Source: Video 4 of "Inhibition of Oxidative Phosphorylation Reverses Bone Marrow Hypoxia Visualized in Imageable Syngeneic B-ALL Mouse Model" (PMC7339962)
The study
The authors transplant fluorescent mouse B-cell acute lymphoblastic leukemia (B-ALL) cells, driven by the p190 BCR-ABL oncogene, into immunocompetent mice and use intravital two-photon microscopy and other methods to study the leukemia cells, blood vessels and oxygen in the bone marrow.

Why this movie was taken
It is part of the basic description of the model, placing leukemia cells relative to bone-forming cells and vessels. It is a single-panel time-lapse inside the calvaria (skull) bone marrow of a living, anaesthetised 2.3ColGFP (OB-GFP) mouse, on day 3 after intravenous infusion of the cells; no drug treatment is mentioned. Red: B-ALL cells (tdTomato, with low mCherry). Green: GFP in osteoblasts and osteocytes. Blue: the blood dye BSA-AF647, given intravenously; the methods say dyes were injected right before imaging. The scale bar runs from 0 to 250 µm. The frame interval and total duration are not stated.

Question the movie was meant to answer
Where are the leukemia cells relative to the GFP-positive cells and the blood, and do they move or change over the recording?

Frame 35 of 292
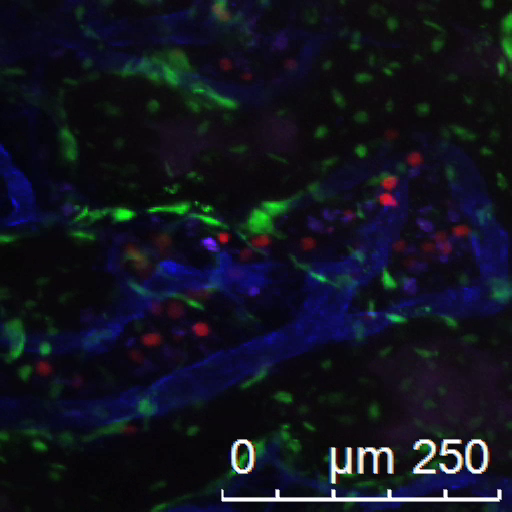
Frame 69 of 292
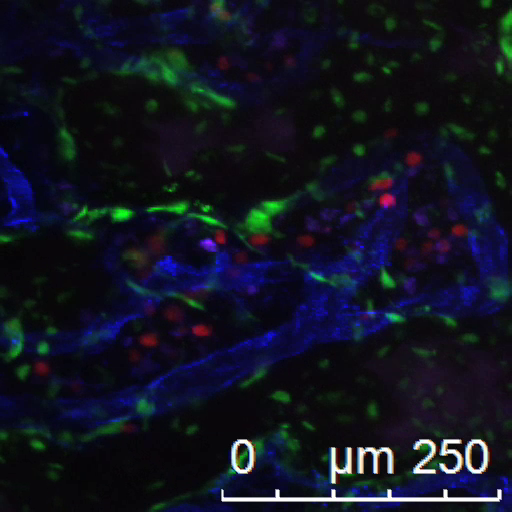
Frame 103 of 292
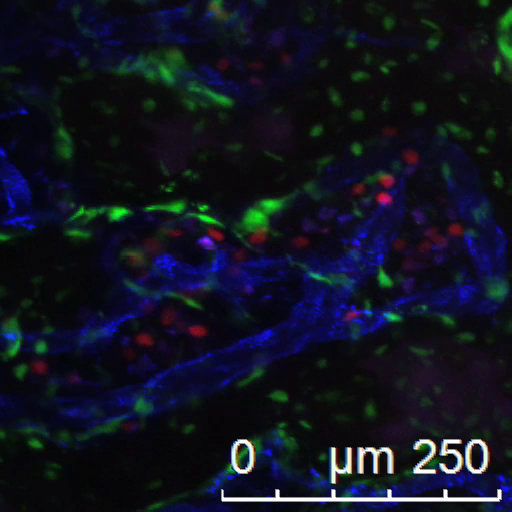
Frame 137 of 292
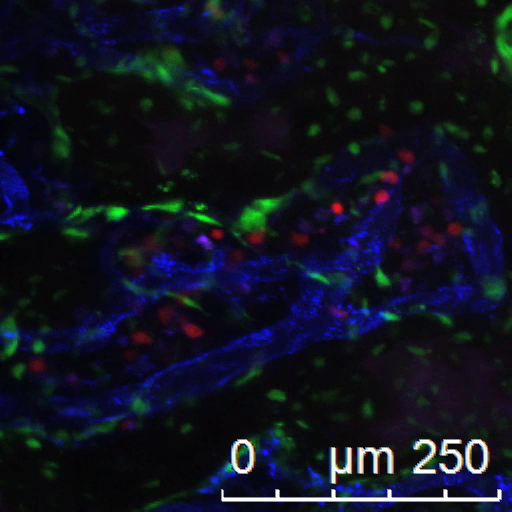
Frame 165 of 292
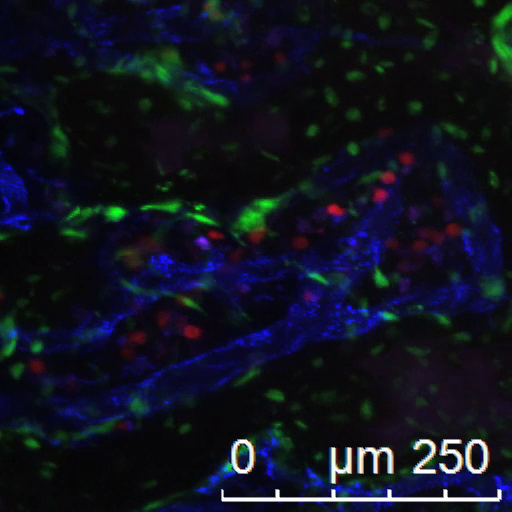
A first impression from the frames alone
Blood-borne albumin changes from an even vessel fill to fixed, coarsening specks, more densely in some sinusoid segments than others. Seen: BSA-AF647 fills the sinusoids evenly at frames 25–35. It then becomes punctate, and much of the speckle pattern keeps its place to the end. The specks look densest and coarsest at the branch point and the limb toward the pair, while the lower trunk shows more edge lines and streaks. Established: marrow sinusoidal endothelium carries scavenger receptors. Inference: the endothelium is probably endocytosing the tracer, and uptake may differ between segments, perhaps with flow or local cell contacts. If so, this 'blood' dye increasingly reports endothelium rather than plasma. Dye stuck to the wall, perivascular macrophages and depth differences remain alternatives.

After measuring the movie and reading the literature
Marrow vessels gather the injected albumin dye
In two recordings of mouse skull marrow with leukemia, fluorescent albumin injected to mark the blood became concentrated over time in specks that stay in place at the vessels, and in one of the recordings a few stretches of vessel stayed smooth and dimmed instead.

A blood dye is useful only while it stays in plasma. Here the albumin dye enters at about frame 25, fills the marrow vessels evenly, and then concentrates in specks. All 8 measured segments of the main movie became more speckled, while mean vessel brightness stayed nearly flat to about frame 133. The pattern belongs to the tissue: frames 49 and 145 correlate at 0.57 after drift correction and 0.00 in raw coordinates, so compression and noise are excluded. The overall pattern lasts to the end, but only 32% of 216 individual specks can still be found at frame 281, against about a tenth by chance.

Three parts of the original claim fail or weaken. Specks sharpen rather than coarsen. The limb has more specks but the lower trunk has more contrast, so segment differences in this movie are not established. And signal between specks is about flat once background is removed, so loss of plasma dye is not shown here.

The other time-lapse, Video 5 (day 9), also becomes more speckled. It contains vessel stretches that remain smooth to the eye: 3 of 3 lost 7-29% of their signal, while 5 of 6 other stretches gained 7-28% and one did not change. Opposite changes in one field exclude a global gain change. The comparison is descriptive, because the stretches were drawn after seeing the gain map, and contrast rose somewhat in two of the smooth ones too.

So retention of dye at the vessel is seen; what holds it is not. Endothelial uptake is the most likely cause, at about 65%, chiefly because living calvarial sinusoids are known to take up acetylated LDL more than arterial vessels and marrow sinusoidal endothelium is reported to take up modified albumin through stabilins. Dye stuck to the inner surface and macrophages on the vessels are not excluded: no cell, lysosome or second-tracer label exists, nor a leukemia-free time-lapse. No link to nearby leukemia cells was found.

The paper calls the dye 'blood' throughout and does not mention the change in the text searched, Figures 1, 2 and 6, or the supplement text; six other figures were not opened, and their captions concern other experiments. This is a real, repeated effect of a probably known kind. Its use is a caution: late images with this dye show retained tracer as well as plasma. A late second tracer, with endothelial and macrophage labels in healthy and leukemic mice, would settle the cause.

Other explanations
1. Dye or aggregates stuck to the luminal surface (about 15%). For: fixed place, edge-enriched specks. Against: slow growth over many time points. Not excluded.
2. Perivascular or sinus-lining macrophages (about 15%, may contribute). For: some cell-sized bright bodies; Video 1 shows beaded cell-like bodies that could be either cell type. Against, weakly: blue cells present before the dye dim (68.9 to 32.9); but their identity is unknown and their red also falls (38.3 to 20.6), so bleaching, focus or cell movement could explain it.
3. Slow blood, clot, adherent platelets or leukocytes (about 4%). Untested with a marker.
4. Focus, display or compression alone (about 1%). Against: raw-coordinate correlation 0.00 and opposite changes in one field. Focus may still explain the segment differences in the main movie and the late fade.
5. Uptake set by nearby leukemia cells: not supported. Video 5 gain versus local red, Spearman 0.02 (p 0.38); main movie gain is non-monotonic with distance (6.0, 10.9, 7.8, 6.7, 13.8). Single-plane test; red light from other depths could hide an effect.

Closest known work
NEAREST OPENED: PMC7156750 (passages): intravital mouse calvaria; sinusoid walls take up AF488-AcLDL strongly, arterial endothelium less, with an arteriole-sinusoid transition. Same: site, wall uptake, vessel-type selectivity. Differs: modified lipoprotein used on purpose, no leukemia; I saw no fill-to-speck time course in the passages read.
PMC8542980 (review, passages): reports Qian 2009, marrow sinusoidal endothelium with functional stabilin-1/-2 takes up FSA and AGE products. Same: cell type and albumin-type ligand. Differs: modified albumin, not a blood-dye time-lapse. Qian 2009 and Li 2009 not opened.
PMC10625979 (abstract only): oxidised albumin, liver. PMC3842245 (abstract only): Alexa488-albumin in cultured lung endothelium. PMC5598545 (abstract only): leaky marrow vessels in AML.
PMC9700769 and PMC11496675 (word searches): nothing matching.
LEFT AS NEW: only the direct time-lapse of a BSA blood tracer going from even fill to fixed specks in leukemic calvarial marrow, with some stretches spared in one movie.

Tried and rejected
Codec pattern (rejected). Coarsening (rejected). Limb and branch as hot spots (count and contrast disagree). Link to leukemia cells (none found). Dye loading of pre-existing blue marrow cells (not seen; they dim). Thin vertical vessel and top-edge limb as smooth controls in the main movie (not informative). Clear plasma clearance in the main movie (about flat after background subtraction).

